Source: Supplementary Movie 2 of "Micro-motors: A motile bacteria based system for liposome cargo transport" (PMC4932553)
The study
The authors mix motile E. coli (strain RP437) with synthetic lipid vesicles (liposomes) of three size classes. The vesicles carry gangliosides, glycolipids meant to bind the bacterial surface. The authors test how bacteria interact with the vesicles and how vesicle size relates to movement.

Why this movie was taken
It is the tracking movie for the smallest vesicles (SUVs, about 100–200 nm). The bacteria are unlabelled; red is rhodamine-labelled lipid in the vesicles, on a grey background. Bacteria and vesicles were mixed in chemotaxis buffer at room temperature and filmed in a closed chamber on an inverted microscope with a 40x objective. Numbered coloured dots and lines are manual tracking overlays added in ImageJ, not fluorescence; contrast was enhanced. Single panel; scale bar 2 µm. No clock is printed and the frame interval is not stated.

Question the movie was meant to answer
How do the vesicle-bearing bacteria move, if at all, and what paths do the tracked objects follow?

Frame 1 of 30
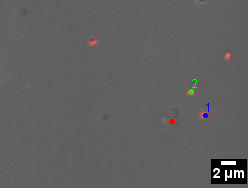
Motile E. coli and ganglioside-bearing lipid vesicles share a layer of chemotaxis buffer, and the question is whether a cell can carry these vesicles and still swim. RP437 is a chemotactic wild-type strain: ion-driven rotary motors turn its flagella, which bundle to push the cell in runs until motor reversal loosens the bundle and the cell tumbles. The vesicle class matters. Vesicles of 100–200 nm would add little drag, but the movie's place in the supplement points to the 1–2 µm class, which rivals the cell in size. In other work a 1.4 µm particle slowed E. coli only from about 16 to 13 µm/s (PMC6023875), so even that cargo need not stop swimming.

At the start the bodies are sparse. Rhodamine-lipid marks compact spots about a micrometre across, including those at tracks 1 and 2, and the brightest lies against a dark body, as expected if lipid sits on a cell. Each spot could be one large vesicle or a cluster of small ones. The same study's small-vesicle cells, by contrast, are outlined as whole rods. No body here resolves as a rod, so which ones are bacteria is unproven; the pale body beside track 3 shows no clear cargo.

One frame cannot separate swimming from drift or Brownian motion. Directed paths with abrupt turns would favour flagellar propulsion; small random jitter would favour diffusion, and shared displacement would favour flow.

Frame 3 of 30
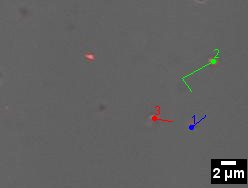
The bodies step unevenly, so flow alone cannot explain their motion, but two frames cannot exclude a slow drift beneath random steps, and active swimming is not established. Track 1 barely moves, then shifts about 2.4 µm. The pale body at track 3 goes roughly 2 µm the other side of its start, away from track 1, while a dark body near the edge stays put. The untracked labelled body moves about 2 µm and changes outline, probably by rotating.

Track 2 steps 2 µm, then turns about 95° and covers nearly 5 µm. A tumble between two runs would do this, but a switch between objects is likelier: the untracked labelled neighbour was only about 2 µm from where track 2 lands and vanishes at that moment, and a faint dark body is left near track 2's earlier place.

Rhodamine-lipid at track 1 nearly disappears and returns only faintly, more likely from a change in focus than from vesicle loss. Without the frame interval, 2 µm steps fit thermal diffusion of a micrometre-sized body over a few seconds as well as slow or interrupted swimming.

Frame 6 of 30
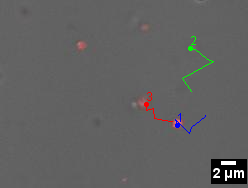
The labelled bodies wander in short, frequently turning steps, which looks more like Brownian motion than sustained runs, although without the frame interval slow or interrupted swimming remains possible. Track 1 steps 0.9 and 2.6 µm, then about 0.8 µm partly back; track 3 takes three steps near 1 µm with sharp turns. Track 2 covers about 3.6 µm, slowing at the end. An untracked dark body without rhodamine moves about 2 µm in another direction, so similar displacement needs no visible vesicle cargo.

Rhodamine-lipid returns brightly at track 1, supporting a focus change over vesicle loss; its fading at track 2 probably has the same cause.

Track 3 now shows rhodamine clearly. The label sits about 1 µm from a pale body, and both shift together, as expected for a bacterium with vesicles bound near one end. The pale body is small and round, so it could be a cell seen end-on or an unlabelled particle. Motion between sequential exposures could also create the offset, so attachment is likely but unproven. Farther off, a second pale body beside weak rhodamine-lipid comes into focus, an untracked pair much like track 3.

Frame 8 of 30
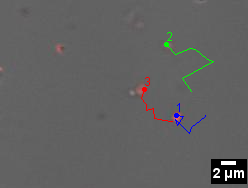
The labelled bodies still step about 1–2 µm per frame, but persistence now differs between them. Track 1 moves 1.4 µm, then turns sharply and goes 0.9 µm, staying near the same spot as a diffusing body would. Track 2 covers 2.1 and 1.8 µm with a roughly 70° turn. Track 3 makes two further 1 µm steps and is now about 5.7 µm from its start after a path near 8 µm, straighter than typical diffusion. Weak propulsion or slow local drift could do this, but so few steps also leave room for chance.

At track 3 the pale body keeps nearly the same side and spacing relative to the rhodamine-lipid through differently directed steps. That weakens the idea of motion between exposures and favours a physical link, although a defocus or channel offset could mimic it. The untracked labelled body moves about 3 µm and ends with rhodamine against a dark body, consistent with vesicles on a cell. An unlabelled dark body shifts about 1 µm, so cargo is not needed for movement on this scale.

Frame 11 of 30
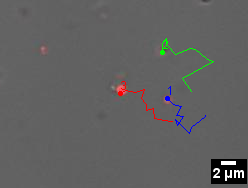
The suspended bodies may be carried by slow drift on top of their random motion. Track 3 covers about 3.4 µm in three steps and ends 3.2 µm away, so it is nearly straight. Swimming could do this, but the untracked labelled body moves about 2 µm the same way, the second pale body with its weakly labelled partner moves nearly 5 µm roughly that way, and tracks 1 and 2 have smaller net shifts with a component in that direction. Two dark bodies hold still, perhaps stuck to a surface or lying in slower fluid; one of them had been wandering within about 1 µm until frame 6. Because they stay put, the shared shift is not stage movement.

Drift does not explain every turn: track 2 doubles back and ends only about 1.2 µm away, as Brownian motion would allow.

The pale body at track 3 stays on the same side of the rhodamine-lipid, further supporting attachment. Rhodamine vanishes and returns at track 1, flares then fades at track 2, and brightens at track 3, probably as each body moves through focus rather than gaining or losing vesicles.

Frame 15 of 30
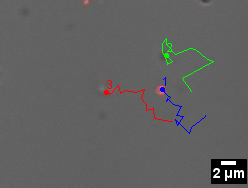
The vesicle-bearing bodies still make short, turning steps rather than sustained runs, so their motion looks mainly thermal, although the missing frame interval leaves weak swimming possible. Track 2 takes four steps of about 0.6–1.2 µm, loops back and ends only 0.7 µm away; track 1 jitters first, then nets about 1.4 µm. Track 3 continues away from its start, netting 1.9 µm, but through a detour.

Track 2 ends displaced slightly the other way, and the untracked labelled body beyond track 3 steps about 1 µm against the proposed drift before vanishing. Such reversals do not rule drift out, because single random steps are as large as the drift over several frames; each of these bodies still lies displaced broadly the same way from where it was first seen. The second pair's rhodamine-lipid, weak until now, flares as it comes into focus. It barely moves for two frames, then jumps about 2.4 µm to the edge of the field, perhaps a brief burst of propulsion or a large diffusive step.

At track 3 rhodamine disappears abruptly while a dimmer pale body remains on the same side. Focus change probably explains both, but vesicle detachment is possible; bright label at track 1 argues against failed illumination.

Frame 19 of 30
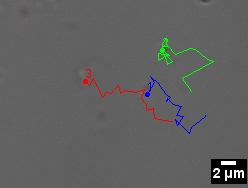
The body at track 3 probably still carries its vesicles: rhodamine-lipid returns strongly for two frames beside the same pale body, then fades again. This argues against the detachment I raised at frame 15 and fits a bacterium with bound vesicles tilting or bobbing through focus.

Track 3 also takes one long step. The drawn step is 2.8 µm, but the pale body moves about 2.1 µm, so marker placement exaggerates it. Smaller, turning steps follow, so no sustained run is evident. Still, track 3 is now nearly 13 µm from its start, farther than an unbiased random walk of such steps usually goes.

Track 1 dims sharply as it takes two aligned steps, then reverses and loses what label remains, again as if leaving focus. Track 2 keeps doubling back, netting under 1 µm. All three now lie displaced broadly the same way from their starts, as slow drift would carry them. Weak propulsion remains possible for track 3, while the still dark bodies could be stuck to a surface.

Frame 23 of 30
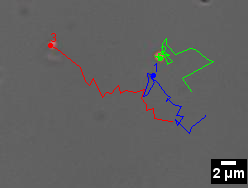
The body at track 3 makes its longest nearly straight excursion so far, as weak propulsion, drift plus chance alignment of thermal steps, or a turning body would allow. Its four drawn steps (about 2.0, 1.5, 2.6 and 0.9 µm) bend only gently, netting nearly 7 µm. The pale body itself moves only roughly 4 µm: much of the extra distance comes from the pair swinging round, which carries the labelled end from behind the pale body to in front of it. Rhodamine-lipid is almost invisible for most of these frames, so the marker's position is also uncertain.

Uniform drift alone does not explain the excursion: track 1 nets about 2.6 µm with only part of its motion in that direction, track 2 shifts about 1 µm another way, and the nearby dark body stays put.

The pale body lay ahead of track 3's marker but ends behind and to one side of the returning rhodamine-lipid. A bacterium carrying vesicles near one end and turning over would do this; a constant channel offset would not, though two separate bodies could. Rhodamine also flares at track 2 without faster movement, probably as that body re-enters focus.

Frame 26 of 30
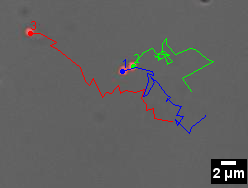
Slow fluid drift probably carries all three labelled bodies here, with Brownian motion or weak propulsion added on top. Tracks 3, 2 and 1 net about 3.1, 3.8 and 4.2 µm in broadly the same direction, and the still dark bodies rule out a moving stage. Some of track 3's apparent swimming may have been flow as well. The bodies do not move in lockstep: track 2 curves toward track 1, and track 1 hardly moves before taking steps of about 2 µm. The dark bodies themselves may be stuck to a surface.

Track 3's short reversal is mainly marker placement, since its rhodamine-lipid barely shifts and then advances about 2 and 1 µm. Its pale companion trails and then fades, compatible with a tilting or defocusing cell.

Tracks 1 and 2 end only about 1.6 µm apart, both brightly labelled. Their vesicles or cells could be sticking together, but a chance encounter, or overlap at different depths, is equally plausible until they move together.

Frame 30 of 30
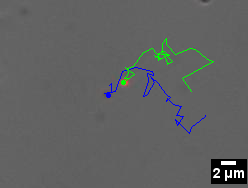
The two labelled bodies that met near tracks 1 and 2 part again, so their vesicles or cells did not form a lasting bond; a chance encounter or overlap at different depths fits better. Track 1 jumps about 2.9 µm away, then 1.5 µm, and nearly stops, while track 2 lingers and follows later, leaving them about 2.6 µm apart. Thermal motion could give this uneven stepping, as could a brief burst of propulsion.

Track 3 heads off nearly at right angles to the other two, so one uniform flow cannot explain all the motion. It is last marked about 25 µm from its start, at the edge of the field, which it has probably left. Track 1's rhodamine-lipid fades over a dark body, compatible with vesicles on a bacterium moving through focus.

By the end, all three have wandered the same general way, as did both untracked labelled bodies, so drift plus Brownian motion is the simplest reading. Track 3 went farthest, but the untracked pale and labelled pair travelled just as fast per frame in nearly the same direction, as a faster layer of fluid would carry both. Weak swimming of track 3 and active transport of vesicles therefore remain unproven, above all without the frame interval.

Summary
Motile *E. coli* normally swim by rotating bundled flagella, alternating runs and tumbles. Here ganglioside-bearing vesicles, marked by rhodamine-lipid, probably sit on some of the bacteria, whose motion is best described as random steps on top of a shared slow drift. The vesicles are more likely the 1–2 µm class than the 100–200 nm class, judging by the movie's place in the supplement and the compact, roughly micrometre-wide spots. Through frame 6 the labelled bodies take steps of up to about 5 µm and turn often; the longest, on track 2, is probably a switch between objects. By frame 15 track 2 loops in place, while track 3 keeps moving away from its start. Around frames 19–23 track 3 makes its longest straight excursion, reaching about 19 µm from its start as its pale companion changes sides. Tracks 1 and 2 approach each other near frame 26 and separate by frame 30, ending about 13 and 9 µm from their starts. Track 3 was last marked about 25 µm away, at the field edge. Rhodamine-lipid repeatedly fades and returns, more likely through defocus than through vesicle loss and rebinding.

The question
The movie answers this partly. It shows the paths: tracks 1 and 2 wander, double back and loop, spreading about as a diffusing body would, while track 3 travels farther and straighter. All three, and two untracked labelled bodies, end displaced within about 40° of the same heading while dark bodies stay fixed, which points to fluid drift rather than stage movement. In the study's vesicle-free movie, by contrast, the cells are resolved rods that keep separate headings in different directions. The movie does not establish that swimming bacteria carry vesicles. No run-and-tumble pattern is clear, no body resolves as a rod, and attachment is inferred from rhodamine-lipid lying against possible cells. The missing frame interval is decisive: 1–2 µm steps could be thermal over a second or more, but at a tenth of a second they would imply swimming.

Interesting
First, the pale body and rhodamine-lipid at track 3 stay about 1 µm apart for many frames, then swap sides by frame 23. This could be a bacterium with vesicles near one pole, turning end over end, although the pale body is smaller and rounder than a cell seen side-on. Confidence is moderate that the two are linked, lower that the pale one is a cell; a membrane stain and simultaneous two-channel imaging would test it.

Second, track 3 goes about three times farther than an unbiased walk of the same steps would predict. Its steps show no persistence beyond a constant bias, and an untracked pale and labelled pair (frames 6–15) moves as fast, about 1 µm per frame, in nearly the same direction. Faster fluid at their depth therefore explains track 3 at least as well as weak propulsion. Confidence in propulsion is low; timed tracking beside inert beads and a paralysed-flagella (*motA*) mutant would separate these.

Third, the dark body below the tracks wanders within about 1 µm through frame 6, then holds one spot from frame 7 to the end without joining the drift. It could be a cell on a loose tether, perhaps a flagellum, that then stuck to the glass. Confidence is low, since debris could look similar; flagellar staining or gentle flow would help.

